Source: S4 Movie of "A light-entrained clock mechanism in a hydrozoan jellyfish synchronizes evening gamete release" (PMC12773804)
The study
The authors work on Clytia sp. IZ-D, a hydrozoan jellyfish from the Pacific coast of Japan. They vary the light-dark cycle, record when gametes are released, and isolate oocytes at set hours post-spawning (hps) to follow their development and test their response to synthetic maturation-inducing hormone (MIH).

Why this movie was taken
It belongs to experiments asking what growing oocytes do once removed from the gonad. A single oocyte, isolated at 17 hps (late stage II), is cultured in vitro in seawater; no hormone treatment is mentioned for this movie. Single panel, transmitted light with no fluorescent marker (it looks like DIC, which the paper names for similar still images). The large round area inside the oocyte is its nucleus (germinal vesicle); the black arrow in the early frames indicates a nucleolus. The movie covers 60 min. The caption mentions a clock of time since isolation at top left, but none is visible in the first and last frames supplied. Scale bar 50 µm. Room at about 21°C.

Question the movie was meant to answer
Does the appearance of the oocyte and its nucleus change during culture outside the gonad, and if so, how and when?

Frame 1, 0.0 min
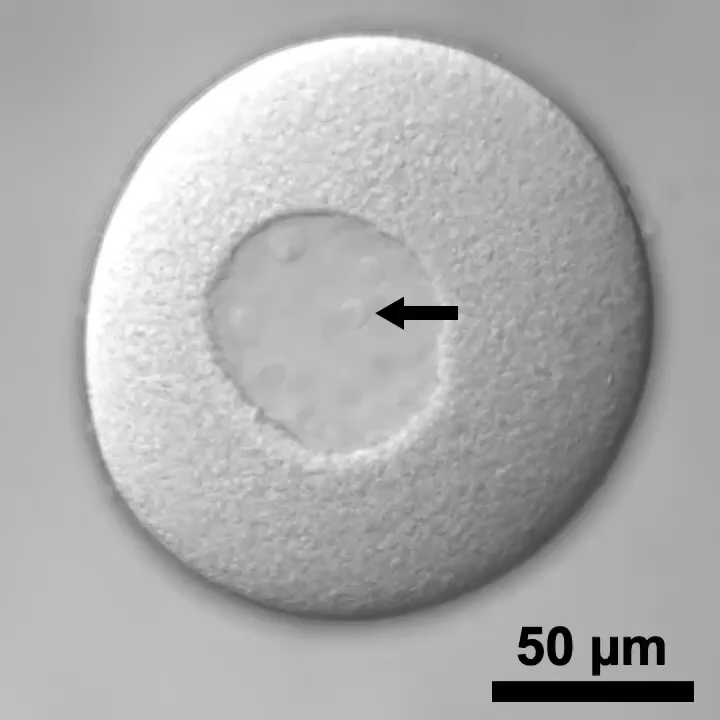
The system is a single growing jellyfish oocyte, held in prophase I of meiosis with its chromosomes enclosed in a large nucleus, the germinal vesicle. In the Clytia gonad, such oocytes grow between two epithelial layers, stocking yolk, RNA and ribosomes. In Clytia hemisphaerica, a growing stage II oocyte has a nucleolus broken into several pieces and a nucleus that only begins to leave the centre late in the stage; a full-grown stage III oocyte is still arrested but has no visible nucleolus and carries its nucleus at the future animal pole (PMC7290932). Only then does light-released MIH act through a receptor on the oocyte to raise cAMP and restart meiosis, beginning with germinal vesicle breakdown (PMC7053711). Here the oocyte has lost its gonad surroundings, and no added hormone is mentioned, so the movie asks what it does when freed from that tissue's influence.

At the start it looks like a late stage II cell. It is about 145 by 141 µm, its cytoplasm densely granular, probably with yolk and other organelles. The germinal vesicle, about 58 µm wide and already some 9 µm off-centre, keeps a sharp boundary that excludes these granules, so the nuclear envelope appears intact. Inside, several rounded bodies stand out from the clear nucleoplasm; the arrowed one, about 6 µm across, is a nucleolus, and the others are probably nucleoli too. Their presence fits an oocyte still making ribosomes, although shape alone cannot show that they are active.

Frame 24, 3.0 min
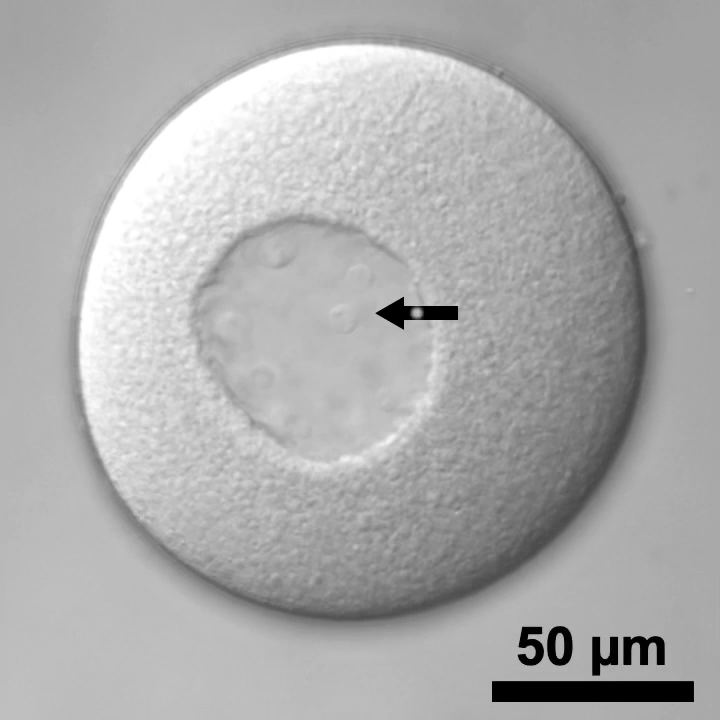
The oocyte remains in prophase arrest, with no sign that isolation has restarted meiosis in these first minutes. The germinal vesicle keeps its size, its off-centre position and a continuous boundary that still excludes the cytoplasmic granules, so its envelope appears to be holding.

The same nucleoli can be followed throughout, keeping nearly the same spacing and the same contrast, so they are neither forming nor dissolving; the very first frame is simply less crisp than those after it. Their drift past the fixed arrow mostly follows the movement of the whole oocyte.

The oocyte becomes slightly rounder, its longer axis shortening by about 1% while the other stays the same. This could be the cortex relaxing after release from the gonad epithelia, although a small roll would look similar. If loss of the gonad is altering cAMP or the kinases that drive maturation, nothing here shows it yet.

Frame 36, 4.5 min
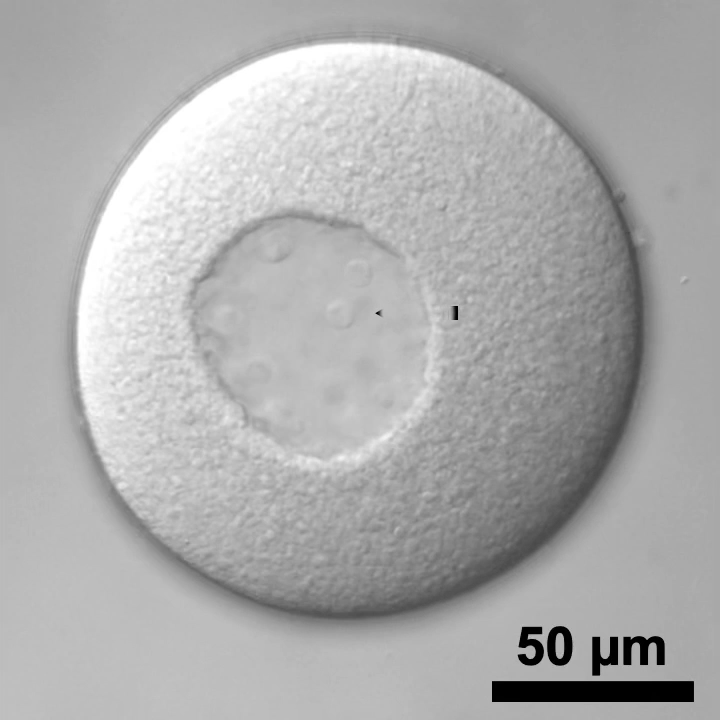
The oocyte remains arrested in prophase I: about 4.5 minutes in, it still shows no visible step toward germinal vesicle breakdown. The germinal vesicle stays about 60 µm across and keeps the cytoplasmic granules out, including along the side the arrow had covered, where the boundary is continuous. The same nucleoli persist in nearly the same arrangement, so neither their dissolution nor mixing of nucleoplasm with cytoplasm has begun.

The one subtle difference is in the nuclear contour, which looks slightly more faceted along its upper edge, with small kinks between flatter stretches. A germinal vesicle envelope can wrinkle before it breaks down, but this change is small, and a slight shift in focus or roll of the cell could bring a different part of the envelope into view. It is not yet evidence of maturation. The cell's diameter holds steady, so the slight rounding seen earlier has not continued.

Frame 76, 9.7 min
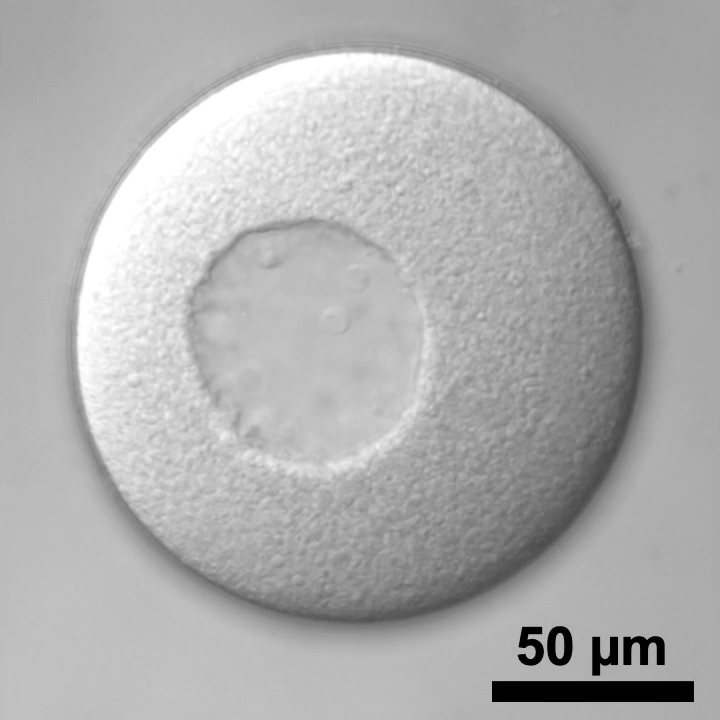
The oocyte still keeps nucleus and cytoplasm separate, but its germinal vesicle is starting to change position and outline. The nucleus edges toward the nearest cell surface: its centre goes from about 10–11 to 12 µm from the cell's centre, and the cytoplasm between envelope and surface narrows by roughly 1 µm. In C. hemisphaerica the nucleus begins to move to the future animal pole late in stage II (PMC7290932), so this may be that movement, though a small roll is not excluded yet.

The envelope's upper edge is faceted, with a distinct corner toward the near side of the cell by the end of the interval, and from about 8 minutes fine lines like shallow folds run inward from the envelope facing the nearest cell surface. Weakening of the lamina could slacken it; a loss of nuclear volume is not evident, as mean nuclear size holds.

The arrowed nucleolus and two neighbours remain distinct, while a few near the envelope become fainter. That could be early nucleolar loss or simply a change of focal plane. In Clytia it would not by itself signal meiotic resumption, since full-grown oocytes lose their visible nucleolus while still arrested. Granules remain excluded, so breakdown has not occurred, and the cell becomes about 1% rounder.

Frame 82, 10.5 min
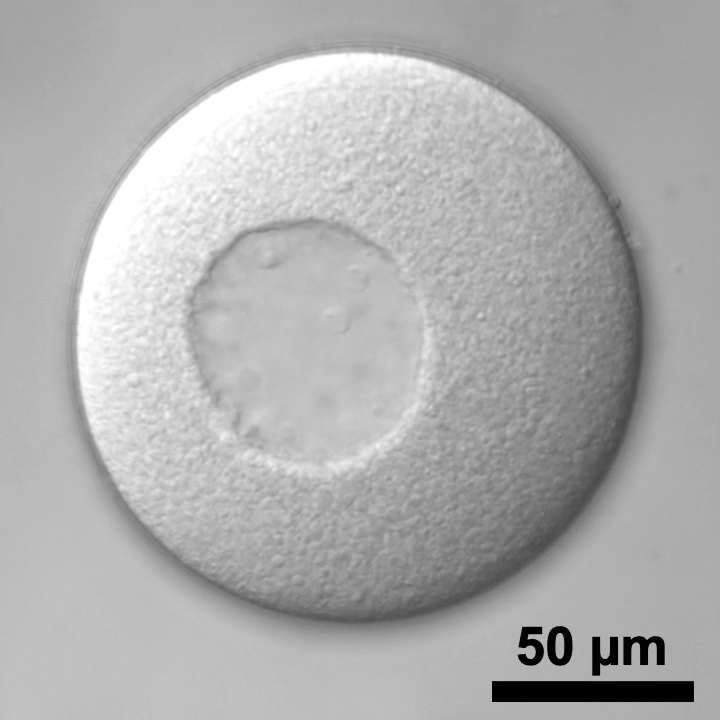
The oocyte has no new behaviour to report here. The movie gives about one fresh view of the cell per minute and holds it, and this interval falls entirely within one such view, so the identical envelope corner, shallow folds and nucleoli do not show that the nucleus was still. What the view does show is an oocyte still in prophase arrest, its germinal vesicle closed to the granules all around its edge. Whether the uneven contour is a lasting feature of the envelope or a passing one has to be judged from later views.

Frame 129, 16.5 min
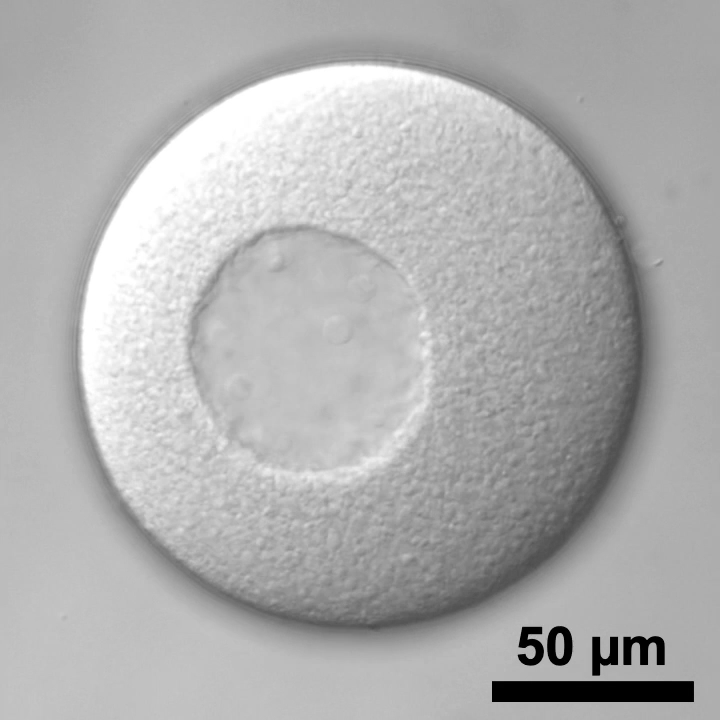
The oocyte remains arrested with its germinal vesicle intact, and the envelope has become smoother rather than more wrinkled. The corner facing the nearest cell surface is sharpest at about 11.5 minutes, then rounds off over the next few minutes, and the nearby folds become less distinct. By 16.5 minutes only gentle unevenness remains. The nucleus keeps its size and still excludes granules, so the envelope appears flexible, probably shifting slightly under pressure from the surrounding cytoplasm, although a small roll or focus change could contribute. This weakens my earlier suggestion that the kinks marked progressive slackening before breakdown.

The upper and central nucleoli and their neighbour persist in much the same arrangement, while a fainter one near the opposite, lower edge now shows a clearer outline. Its earlier fading was therefore probably a matter of focal plane, not disassembly. If leaving the gonad has triggered maturation signalling, it has not yet visibly dismantled the nucleus or nucleoli.

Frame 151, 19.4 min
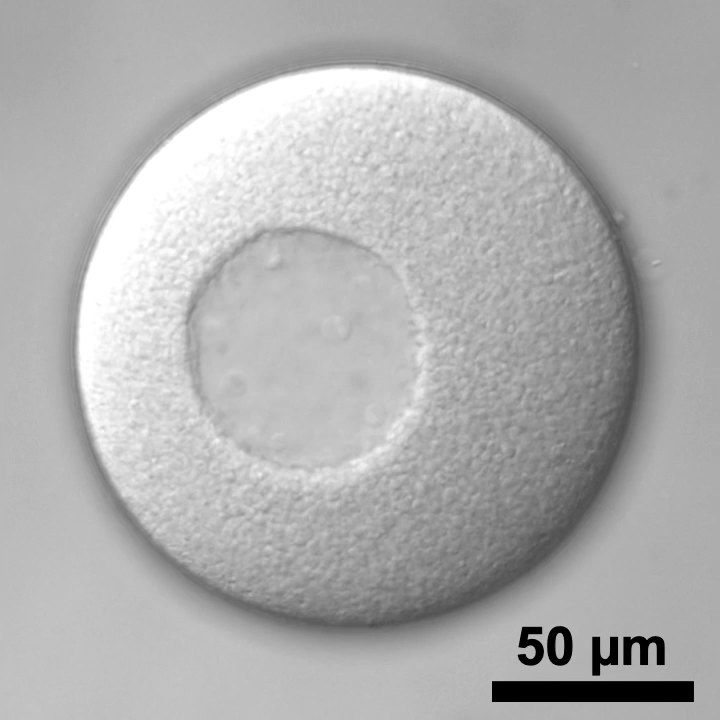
The oocyte is still arrested in prophase I nearly 20 minutes into the movie, with no visible step toward germinal vesicle breakdown, but its nucleus keeps moving toward the nearest cell surface. The germinal vesicle's centre now lies 13–14 µm from the cell's centre, against about 9 at the start, and the cytoplasm between envelope and surface has narrowed from about 32 to 27.5 µm. The cell has also finished rounding up, at about 139 µm across. The envelope remains a continuous barrier to cytoplasmic granules. Its side facing the nearest cell surface shifts slightly between small undulations and a smoother curve, without the folds building up, which supports a flexible envelope over one that is steadily losing its lamina support.

The germinal vesicle looks perhaps 2–3% shorter along one axis; that could be slight nuclear shrinkage, but a small focus shift would also change the apparent size.

The upper and central nucleoli persist in place. The neighbour of the central one fades as another rounded body near the opposite lower edge becomes clearer, which fits a different focal level better than nucleolar loss. Any maturation signalling started by isolation, such as a rise in cAMP, would be invisible here.

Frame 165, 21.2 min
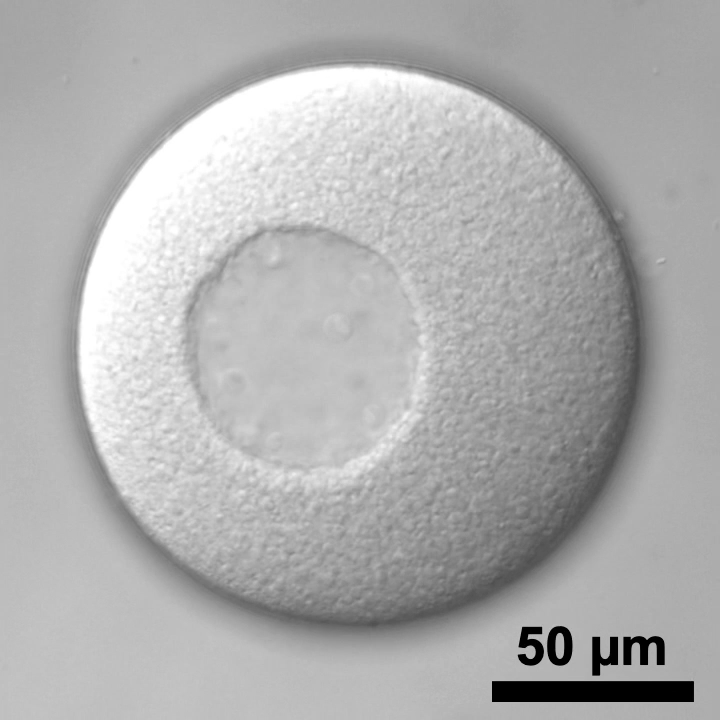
The oocyte remains arrested in prophase I, but its germinal vesicle envelope looks more irregular. Between two views a minute apart, the side facing the nearest cell surface goes from a fairly smooth arc to a finely scalloped edge with small steps. The envelope may be slackening locally, from a weaker lamina or a small imbalance between its area and the nuclear volume. Two views cannot show how fast this happened or whether it lasts, and nucleolar outlines near the envelope sharpen too, so a slight focus shift probably contributes. With similar folds having smoothed out before, this is not yet evidence of progressive wrinkling.

The upper and central nucleoli persist, and ring-like bodies become clearer near the envelope on the far side and along the lower edge. Their reappearance argues against nucleolar dissolution so far. The nucleus does not shrink further and granules stay outside it, so breakdown has not begun.

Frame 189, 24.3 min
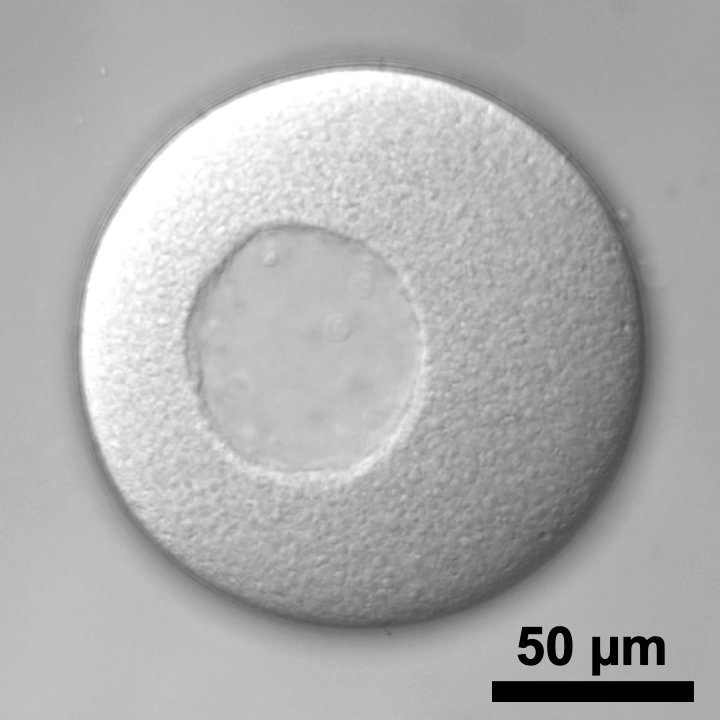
The oocyte stays arrested in prophase I past 24 minutes, its germinal vesicle intact and the cytoplasmic granules still kept out. The envelope facing the nearest cell surface remains pliable. Its fine scalloping has softened by the next view, about a minute later. A corner with a straighter flank then sharpens at about 22.5–24 minutes and rounds off again by 24.3 minutes, leaving mild unevenness. This repeats the earlier cycle, so the scalloping at 21.2 minutes was not a lasting step toward breakdown. Cytoplasmic movement pressing on a flexible lamina could produce it, though small focus changes probably contribute.

The germinal vesicle now measures about 2% larger across, while the cell's diameter is unchanged. This argues against the slight nuclear shrinkage I considered at 19.4 minutes, since differences this small are within what a focus shift could give.

The upper and central nucleoli persist, as does the one near the envelope on the far side. Those along the lower edge blur, probably because they leave the focal plane, so nucleolar disassembly is still not evident.

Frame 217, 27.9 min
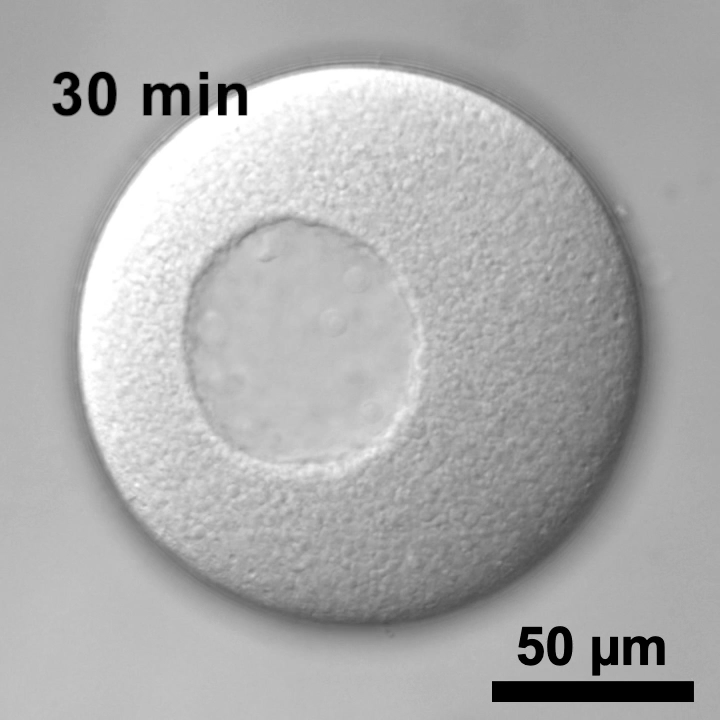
The oocyte is still held in prophase I with its germinal vesicle intact as the movie's time mark reads 30 min after isolation, so half an hour outside the gonad has not brought on breakdown. The envelope still keeps the cytoplasmic granules out.

The nucleus continues its slow approach to the nearest cell surface. Its centre lies about 14 µm from the cell's centre, against 9 at the start, and the cytoplasm between them has thinned by about 6 µm. The same nucleoli stay in view throughout, so a roll large enough to produce this is unlikely, and the nucleus is probably migrating, as late stage II nuclei do in C. hemisphaerica (PMC7290932).

The envelope also reshapes locally. Its flattened upper stretch draws into a low, off-centre peak from about 26 minutes, while the side facing the nearest cell surface becomes a smoother arc. Such shallow bends have come and gone before, so this fits a pliable nucleus better than progressive collapse.

The central nucleolus persists, though with about a quarter less contrast than at the start, and others near the envelope become clearer. The upper one changes from a compact ring to a blurred, elongated shape; it could be deforming or overlapping an envelope fold, but a focus shift is as likely. General nucleolar dissolution is not evident.

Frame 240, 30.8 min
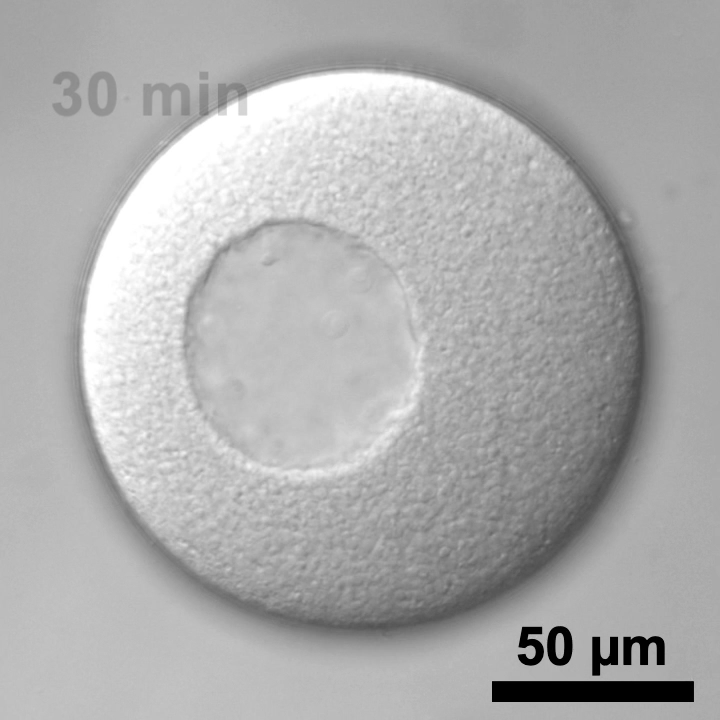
The oocyte remains in prophase I with its germinal vesicle intact, and the envelope keeps shifting shape without losing its barrier. The low peak on its upper stretch has flattened into a smoother arc by the next view, about a minute on, so it was another passing bend. By about 30.3 minutes, a small inward kink appears on the side facing the bulk of the cytoplasm, with uneven folds just below it. Cytoplasm pressing on a pliable envelope could cause this; local weakening of the lamina is possible, but the nucleus does not measurably shrink and granules stay outside. The nucleus has come slightly closer still to the nearest cell surface, its centre now about 15 µm from the cell's centre.

The nucleolar outlines become fainter together, although the central one can still be followed and the upper one looks more compact again. These bodies have faded and returned before, so a small change in the level sampled could contribute. But the cytoplasmic granules and the envelope stay as sharp as earlier, so general blurring is not the cause, and a gradual loss of nucleolar material is becoming a real possibility.

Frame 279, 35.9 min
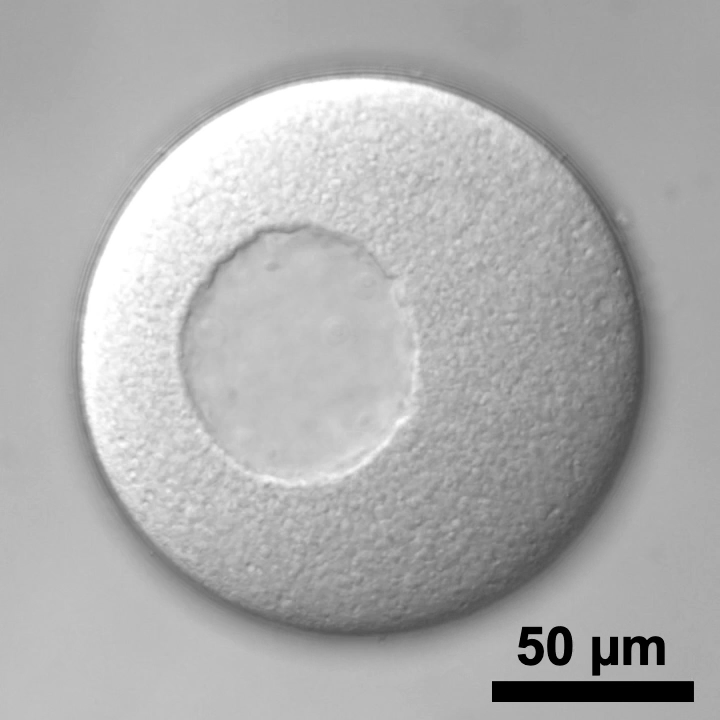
The oocyte remains in prophase I, but its germinal vesicle envelope now wrinkles over a longer stretch and for longer than in most earlier bouts. From about 33 minutes, the upper edge and the side facing the nearest cell surface break into small scallops that persist and sharpen to 35.9 minutes. By then a new step-like notch has appeared where the upper edge turns toward the bulk of the cytoplasm, while the kink seen lower on that side at 30.8 minutes has smoothed out.

The germinal vesicle keeps its size, so volume loss does not explain the folds. A softening lamina or shifting cytoplasmic forces could. The nucleus has also nearly stopped approaching the cell surface: the cytoplasm between them holds at about 25–26 µm, as it has since about 29 minutes. This revives the possibility that the envelope is slackening, though earlier folds reversed.

The envelope still excludes granules. The upper and central nucleoli persist, the central one only faintly, and the nucleoplasm as a whole is smoother than at the start while granules and envelope stay crisp. Gradual nucleolar loss is therefore likely, although which bodies have gone and which have left the focal plane cannot be told.

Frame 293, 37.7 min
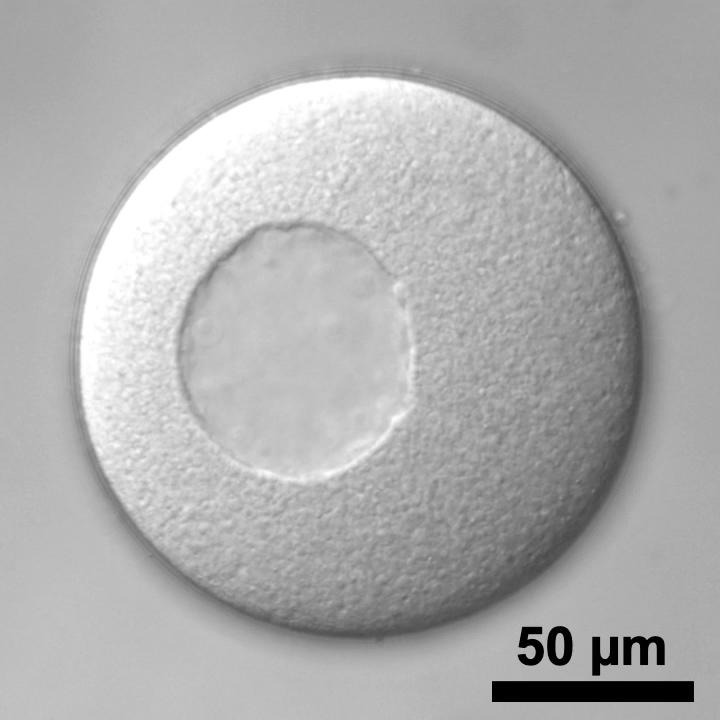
The oocyte remains arrested in prophase I, and the wrinkling of its germinal vesicle envelope neither deepens nor leads to breakdown. Between two views a minute apart, the scallops facing the nearest cell surface soften. On the side facing the bulk of the cytoplasm, the step-like notch becomes shallower, while a corner lower down stands out more, with a flatter stretch between them. The envelope is therefore still uneven, but a different part of it now looks bent.

The nucleolar pattern differs between the same two views, with the upper one fading and a ring-like one near the envelope becoming clearer, so a focus shift or slight roll may explain part of this. It also weakens the case for progressive slackening I raised at 35.9 minutes, although a softened lamina remains possible. The germinal vesicle shrinks by no more than about 1–2% and excludes granules, so neither clear shrinkage nor mixing of nucleoplasm with cytoplasm is evident.

